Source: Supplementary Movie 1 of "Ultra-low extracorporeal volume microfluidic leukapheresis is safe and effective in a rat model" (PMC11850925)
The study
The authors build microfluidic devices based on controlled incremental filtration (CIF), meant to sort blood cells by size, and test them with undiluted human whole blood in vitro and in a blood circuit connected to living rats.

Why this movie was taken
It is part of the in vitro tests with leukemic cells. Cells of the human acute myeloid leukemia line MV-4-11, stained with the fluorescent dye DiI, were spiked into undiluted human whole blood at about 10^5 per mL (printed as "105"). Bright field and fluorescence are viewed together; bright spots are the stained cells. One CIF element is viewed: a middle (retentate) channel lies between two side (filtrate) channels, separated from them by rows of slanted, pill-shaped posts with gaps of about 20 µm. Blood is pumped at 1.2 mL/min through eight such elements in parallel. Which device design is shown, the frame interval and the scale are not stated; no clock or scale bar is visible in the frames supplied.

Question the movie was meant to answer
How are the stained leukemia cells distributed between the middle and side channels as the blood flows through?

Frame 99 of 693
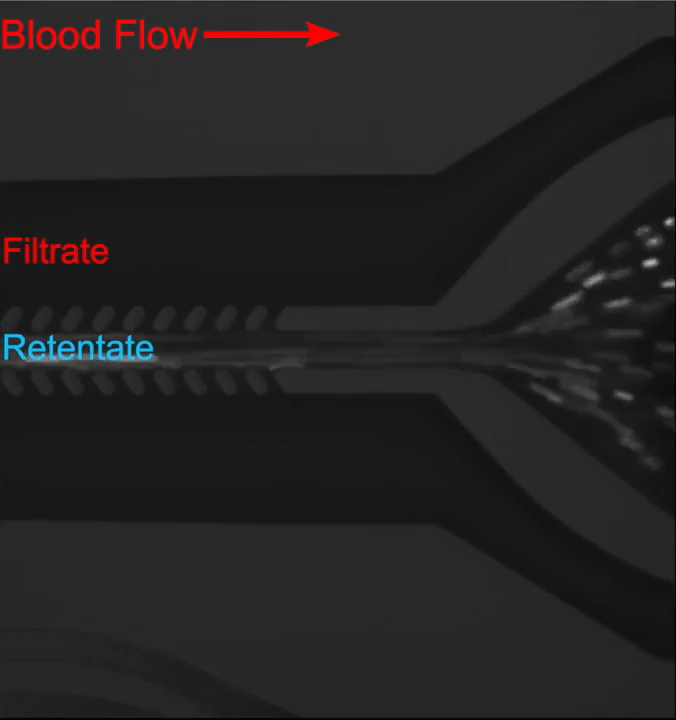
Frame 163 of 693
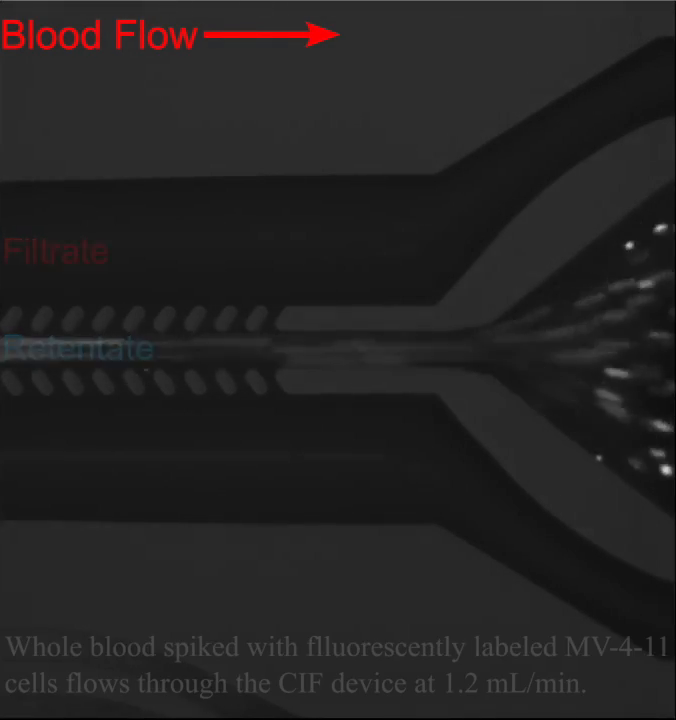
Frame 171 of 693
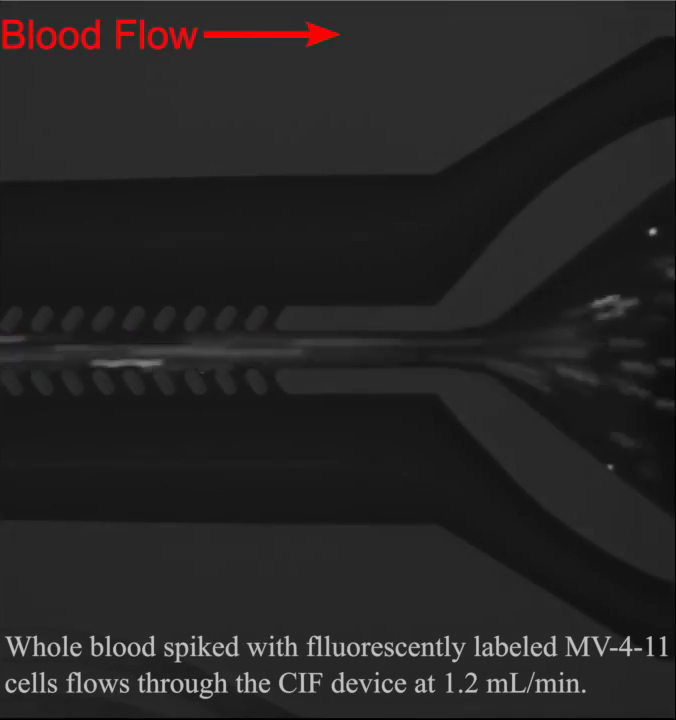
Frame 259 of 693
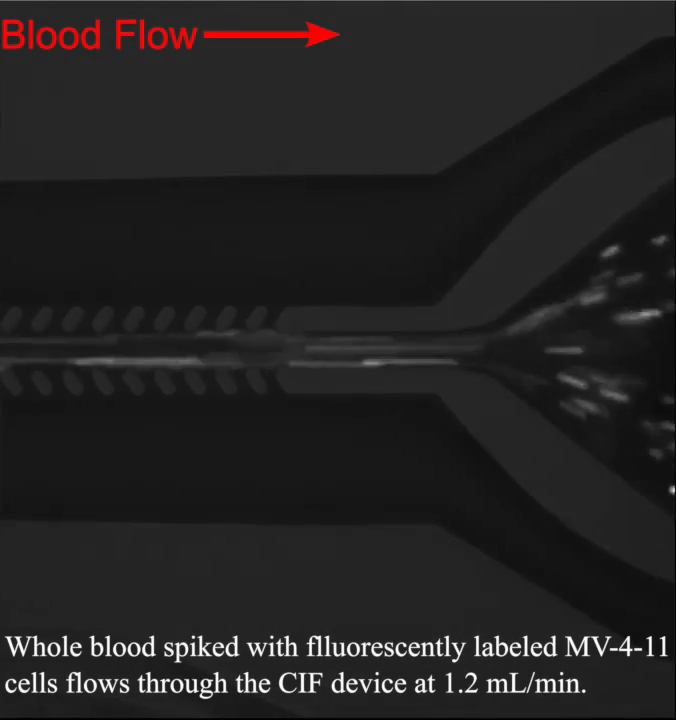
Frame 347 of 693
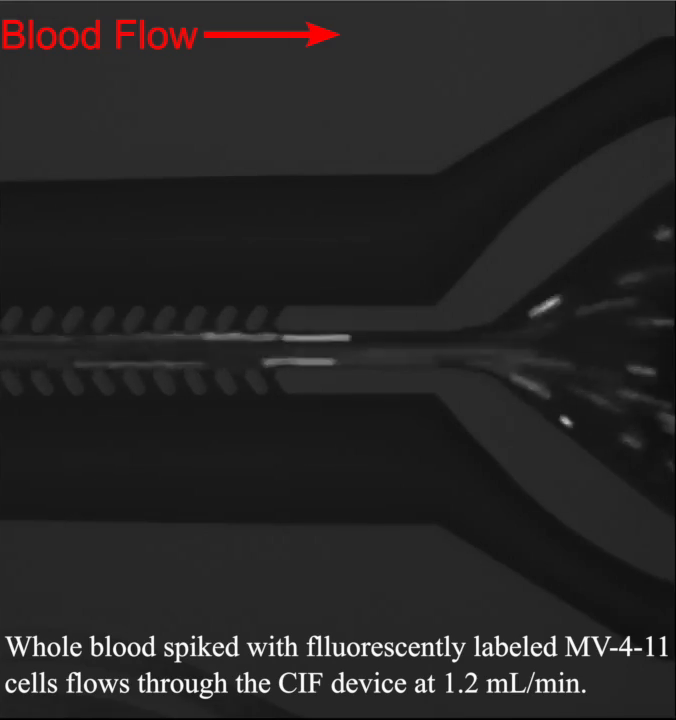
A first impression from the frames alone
Fast whole-cell-like escapees form a small, recurrent leak that is easily overlooked. Seen: faint streaks many posts long recur in the filtrate. The clearest in the sheets are at frames 60, 435, 465 and 693. The notes counted about 40 over the movie, some joining end to end in successive views. Light summed along the brightest (near 251 and 693) was judged similar to a retentate cell, so at least some are probably intact MV-4-11 cells and not only dye fragments. Inference: the escapees could be a smaller or softer subset, or ordinary cells knocked into the withdrawn layer by red cells. Because speed smears their light, bright-spot viewing would overstate retention.

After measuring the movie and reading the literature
Few leukemia cells leak into the side channels
In this movie 59 faint, fast streaks ran through the side channels against about 1,000 labelled leukemia cells through the middle one, a small leak that the authors had already measured by counting cells in the collected blood.

In this filter, blood runs down a middle channel while thin layers of fluid are drawn off through gaps between posts. Small cells leave with that fluid; large cells should stay. The first reader saw faint, very long streaks in the side channels and proposed that leukemia cells had got through.

What cannot be settled comes first. No test on this movie can show a nucleus, size or softness, so why a cell passes is untested. The other movie has no labelled cells.

The streaks are real. A search found none in plain parts of the chip. In the side channels I count 59 passages by hand and 65 by automatic joining; 37 are clearly bright. Four clear pairs continue from one exposure into the next, so these are moving objects. They cover 170-400 pixels per exposure, against 19-29 in the widening middle outlet.

Are they cells? Measured with the same band, the 18 best streaks have 1.45 times the light of middle-outlet spots. All 59 have between 0.66 and 1.22 times, depending on the speed assumed, and none falls below the dimmest twentieth of the spots. That fits labelled cells for most streaks. It does not prove intact cells, and some of the faintest may be debris or compression residue.

How large is the leak? About 1,000 cells crossed the middle outlet, which gives 5.7%. By total light it is only 1.5-2.5%. Very faint streaks are mostly missed, while overlapping middle cells are merged, so the errors pull both ways. A few percent is all I claim.

The paper already reports a leak. Cells counted in collected outputs gave 90.1% in the middle output for Design 2 and 72.5% for Design 4. It plots the filtrate concentration and shows cells in a filtrate sample. The movie's value is below both losses and nearer Design 2; the design shown is not stated. Earlier work on this filter type also describes white cells escaping to the side channels.

The reader is right that speed hides escapees from the eye, and the Fig. 2h phrase 'little to none' is generous. But the retention figures come from counted samples, so blur does not inflate them.

One detail I did not find in print: 46 of 59 escapees run in the middle part of the side channel, and more in the lower one. It rests on one element and a simplified flow map, weakens among the brightest streaks, and has little weight.

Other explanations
1. Dye fragments, aggregates or vesicles for most events (about 12%): against, streak light is comparable with fan spots in a matched band. For, it is not much above them if speed is 200 px, and DiI debris can be bright. Not excluded for individual streaks.
2. Compression or background artefact for most events (under 3%): against, no bright hits in plain chip, motion continues between exposures, some streaks bend with the exit. For, static codec bands do occur in the channels, and some of the faintest of the 59 may be codec residue.
3. Cause, smaller or softer MV-4-11 subset: untested. Light is not clearly lower in the filtrate, but light is a poor size measure.
4. Cause, red-cell collisions pushing ordinary cells into the withdrawn layer: untested; would need diluted blood. I cannot rank 3 and 4.
5. A separate dim population: weakly disfavoured. Slower streaks are brighter per pixel (Spearman -0.54, p=0.02, n=18), expected if the same light is spread over more pixels; but light per exposure tended to rise with speed (0.45, p=0.06), which a pure depth account does not predict.

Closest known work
PMC11850925 (source; passages and figures opened): same cells and device; the leak is measured from collected samples. Differs only in not describing the moving streaks. This is the nearest.
PMC5075940 (passages opened): earlier CIF device on platelet-rich plasma; a larger critical diameter 'allows more leukocytes to escape from the centre to the side channels'. Same kind of leak; other cells and fluid.
PMC9376077 (passages opened): CIF on diluted recirculating blood, over 85% white cell removal, higher at lower flow ratio. Same incomplete retention; normal white cells.
PMC13118485 and PMC8433405 (abstract openings only): methods for routing probability by size and for mapping migration; not this case.
Left as new: only the streak kinematics and lateral positions in one element, neither tested elsewhere.

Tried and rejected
- First detector without static removal: repeated identical coordinates (e.g. y 239, frames 175-201) were codec residue.
- Peak counting of retentate cells split streaks (2.9-4.9 per frame); components give 2.6-3.0.
- My first light comparison used different windows (8,418 for fan spots); replaced by a matched band (5,122).
- My earlier claim that 5.7% is a lower bound is withdrawn: light flux gives 1.5-2.5%.
- Apparent regular timing (variance/mean 0.23 in 14 bins, 0.03 in 7) rose to 0.82 at 29 and 50 bins; not claimed.
- Total channel width could not separate Designs 2 and 4.

